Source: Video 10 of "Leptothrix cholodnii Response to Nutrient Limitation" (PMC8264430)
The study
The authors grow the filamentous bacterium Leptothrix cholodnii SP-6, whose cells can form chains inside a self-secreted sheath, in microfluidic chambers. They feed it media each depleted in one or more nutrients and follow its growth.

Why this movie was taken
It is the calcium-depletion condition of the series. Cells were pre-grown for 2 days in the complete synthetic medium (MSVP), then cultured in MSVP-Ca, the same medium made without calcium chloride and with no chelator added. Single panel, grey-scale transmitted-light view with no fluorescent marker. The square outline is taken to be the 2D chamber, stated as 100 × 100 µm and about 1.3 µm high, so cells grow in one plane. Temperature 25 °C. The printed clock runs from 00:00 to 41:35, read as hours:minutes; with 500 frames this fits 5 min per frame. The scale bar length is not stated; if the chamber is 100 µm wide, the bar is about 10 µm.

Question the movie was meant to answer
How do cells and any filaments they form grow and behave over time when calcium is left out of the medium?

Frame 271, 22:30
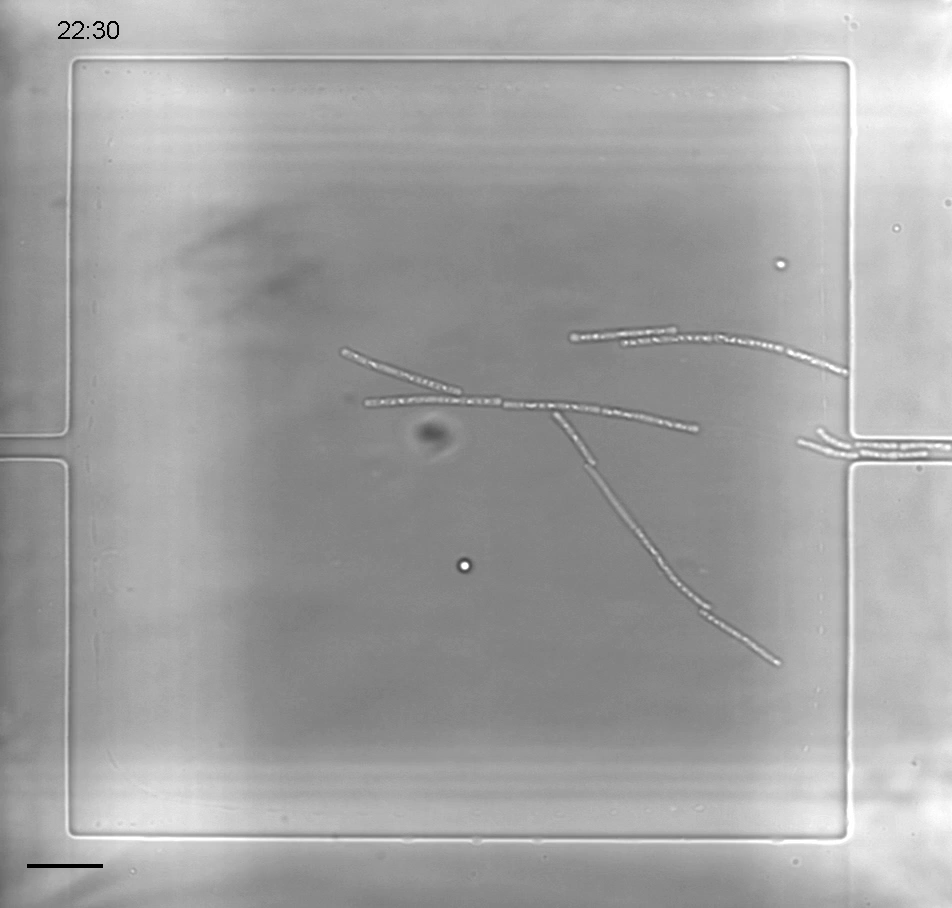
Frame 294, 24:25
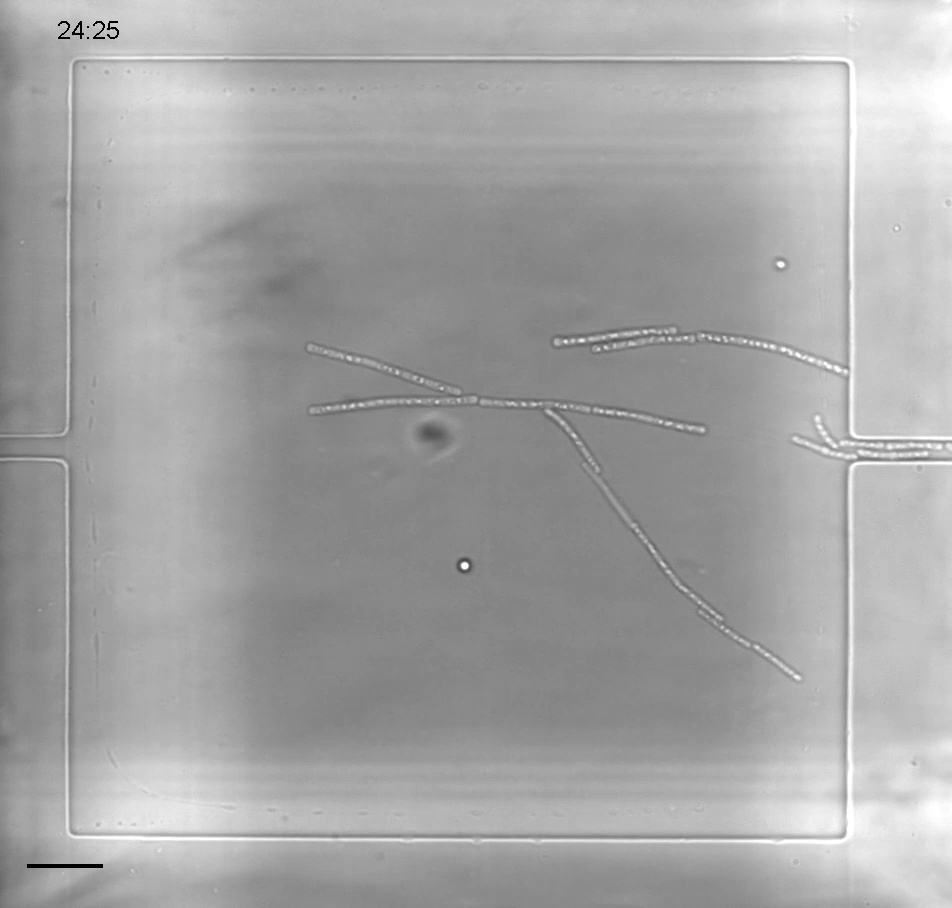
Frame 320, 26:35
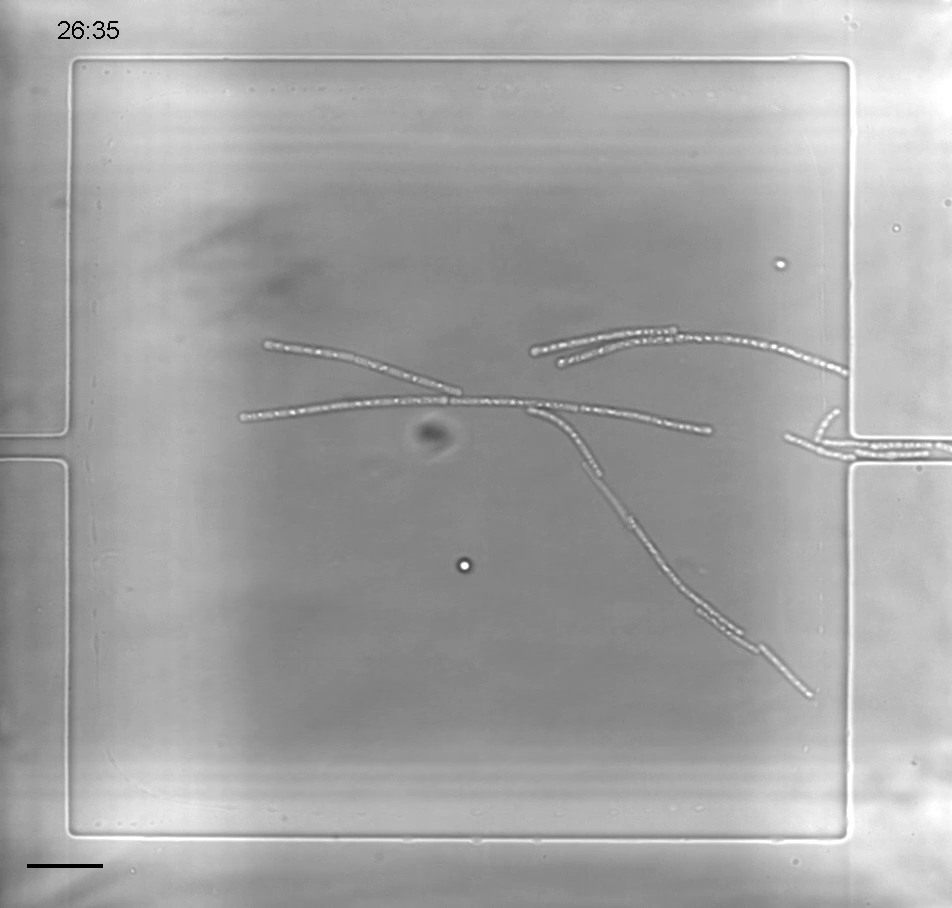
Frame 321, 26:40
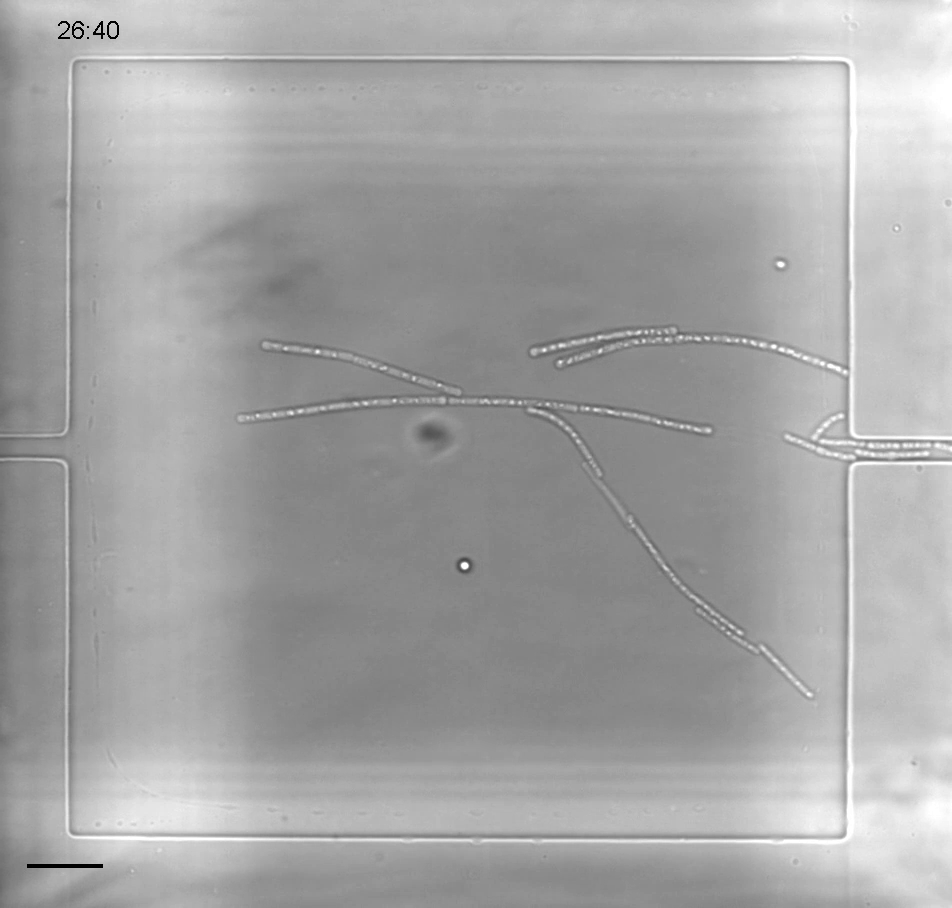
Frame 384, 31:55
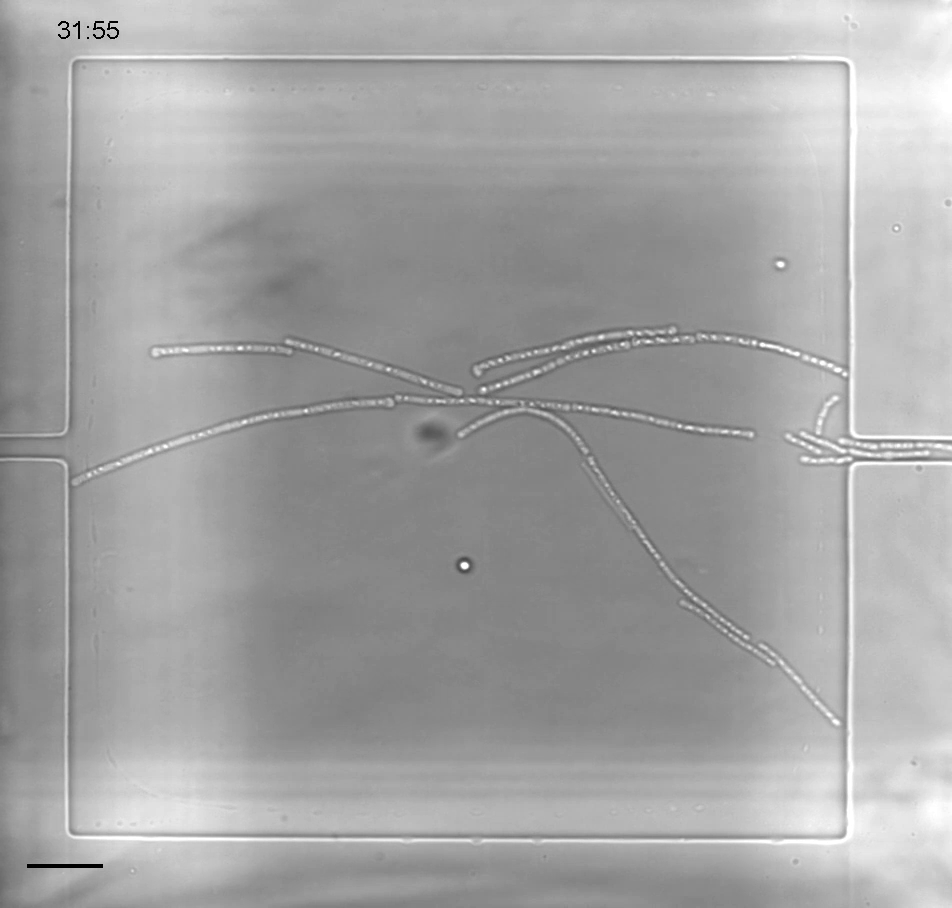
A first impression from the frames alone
Growth turns from exponential to nearly linear, at a different constant rate in each lineage. The notes describe lengthening doubling times. The same summed lengths give almost constant added length per hour. The wall-side lineage adds about 3 to 3.7 µm/h from 22:30 onward (42 to 107 µm). The third adds about 4 to 5.5 µm/h (44 to 138 µm). The middle one rises to roughly 8 to 10 µm/h and levels off after about 31:55. A steadily worsening medium or rising drag would not obviously give a plateau in each lineage. Linear growth is expected (inference) if a growth-limiting component is no longer made and is only partitioned among descendants, such as calcium carried over in the envelope, if supply is fixed, or if only a fixed number of cells per chain still elongates.

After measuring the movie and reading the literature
Calcium-starved bacterial chains slow gradually
In one calcium-free chamber all three bacterial families kept slowing for about 30 hours; only one of three added a constant length per hour over the whole period claimed, and what causes the slowing was not tested.

The tests that would settle the cause cannot be run here: no complete-medium movie reaches 22-41 h, and there is no calcium add-back or calcium measurement. What follows concerns three lineages in one chamber.

The first reader saw each family of Leptothrix adding a fixed length per hour late in calcium starvation and proposed a switch from exponential to linear growth, perhaps because a component is no longer made and only partitioned.

I traced fragments at 19 times (images). Over the whole claimed window, constancy holds in 1 of 3 lineages: the wall family adds 3.35 and then 3.49 µm/h, and a straight line is its best late fit. The third rises from 4.66 to 5.43 and is compatible with a plateau only from 29 h. The middle one rises from 7.53 to 9.59 and is still accelerating; its reported levelling off is not found.

In 3 of 3 lineages growth per unit length falls from about 10-13 h to the end. A slowing exponential beats an exponential-to-linear switch in two and trails by two AICc units, a tie, in the third. The fitted switches scatter from 17 to 25 h, with nothing special at 22:30. I infer that the near-plateaus are the broad inflection of slowing growth, but the late data alone (nine points) cannot exclude a linear phase in the wall family.

If only a fixed set of cells grew, most of a chain should be still. Stretching is spread along 4 of 5 chains mapped, unevenly and with some unreliable tip values. If equal inherited stores were diluted, the most expanded family should be slowest; the middle family expanded 71-fold and outgrows the wall family, at 21-fold. A logistic dilution law with unequal stores remains possible. Dilution-driven convergence to linear growth is known in E. coli blocked in DNA replication.

Evidence against calcium as the cause: 2 of 2 complete-medium chains also slow within 10.5 h, though only to about 0.25 per h at 65-71 µm; the paper reports exponential elongation after EGTA for most fragments; and filaments crowd the inlet, so supply may fall. One carbon- and calcium-free lineage also slows, by rough reading.

The paper's Figure 3C plots this medium to 26 h with a gentle late bend. Supplementary Figs 9 and 11 could not be opened as images. What remains new is modest: measured slowing to 41.6 h, cause unknown.

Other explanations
1. Partitioned, no-longer-made component giving linear growth (first reader), about 15%. For: linear wins late in 1 of 3; a logistic (Droop-type) dilution law trails the slowing exponential by only 4-10 units from 10 h, beats the switch in 2 of 3 and is marginally best in 1 of 3 late; a published dilution case converges to linear growth. Against: from 10 h pure linear growth loses in 3 of 3; with equal starting stores the most expanded lineage should be slowest, but near 38 h the middle (59-fold) grows at 0.052 per h and the wall lineage (18-fold) at 0.036. Unequal stores are untested.
2. Only a fixed number of cells elongate, about 7%. Velocity rises along 4 of 5 chains. Counter-evidence: some quarters show almost none (M_right first quarter 0.016, W_top tip -0.01) and some estimates are negative (M_upper_left tip -0.145, third lineage -0.073), read as tracking failures at tips and overlaps but not proven so.
3. Segment death. Seen in 2 of 3 lineages (about 10 and 5 µm); too small for the fall.
4. Wall contact or drag, about 10%. The wall lineage is slowest and touches the wall from about 4 h; the other two slow before touching one.
5. Length or crowding. MSVP chains slow as they lengthen (2 of 2), so a contribution cannot be excluded; yet at 65-71 µm they grow at 0.25-0.27 per h, far above this movie.
6. Tracing error. Endpoints were chosen by one reader and late fragments overlap; missed fragments may explain the first reader's middle plateau (inference).

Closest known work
PMC8264430 (source, opened): same organism and medium; plots slower growth to 26 h. Left as new: measured continued slowing to 41.6 h in 3 lineages of one movie, model comparison, and a map of where chains stretch.
PMC11666246 (opened at relevant passages): E. coli blocked in DNA replication dilute their genome and move from exponential toward linear growth. Same: sub-exponential growth measured in single cells, a precedent for the first reader's mechanism. Differs: known diluted factor, other organism, no calcium.
PMC11838505 (opened at relevant passages): Listeria foci grow exponentially then slow as local nutrients fall, earliest at the crowded centre. Same: time-lapse slowing under limitation. Differs: intracellular, density-linked.
Searches gave no other calcium-starved Leptothrix growth-law study.

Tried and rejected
Automatic ridge maps: not used for lineage length, since parallel chains merge. Quadratic and exponential-plus-constant fits: compete late, so the late window alone (n=9) cannot identify a law. Third-lineage kymograph: rejected, velocity jumps at overlaps. MSVP-C-Ca: one lineage read from the picture, last frame too tangled. Opening supplementary figure images failed. Using live length only does not change the ranking of models: linear best in 1 of 3. Per-cell elongation was not measured.

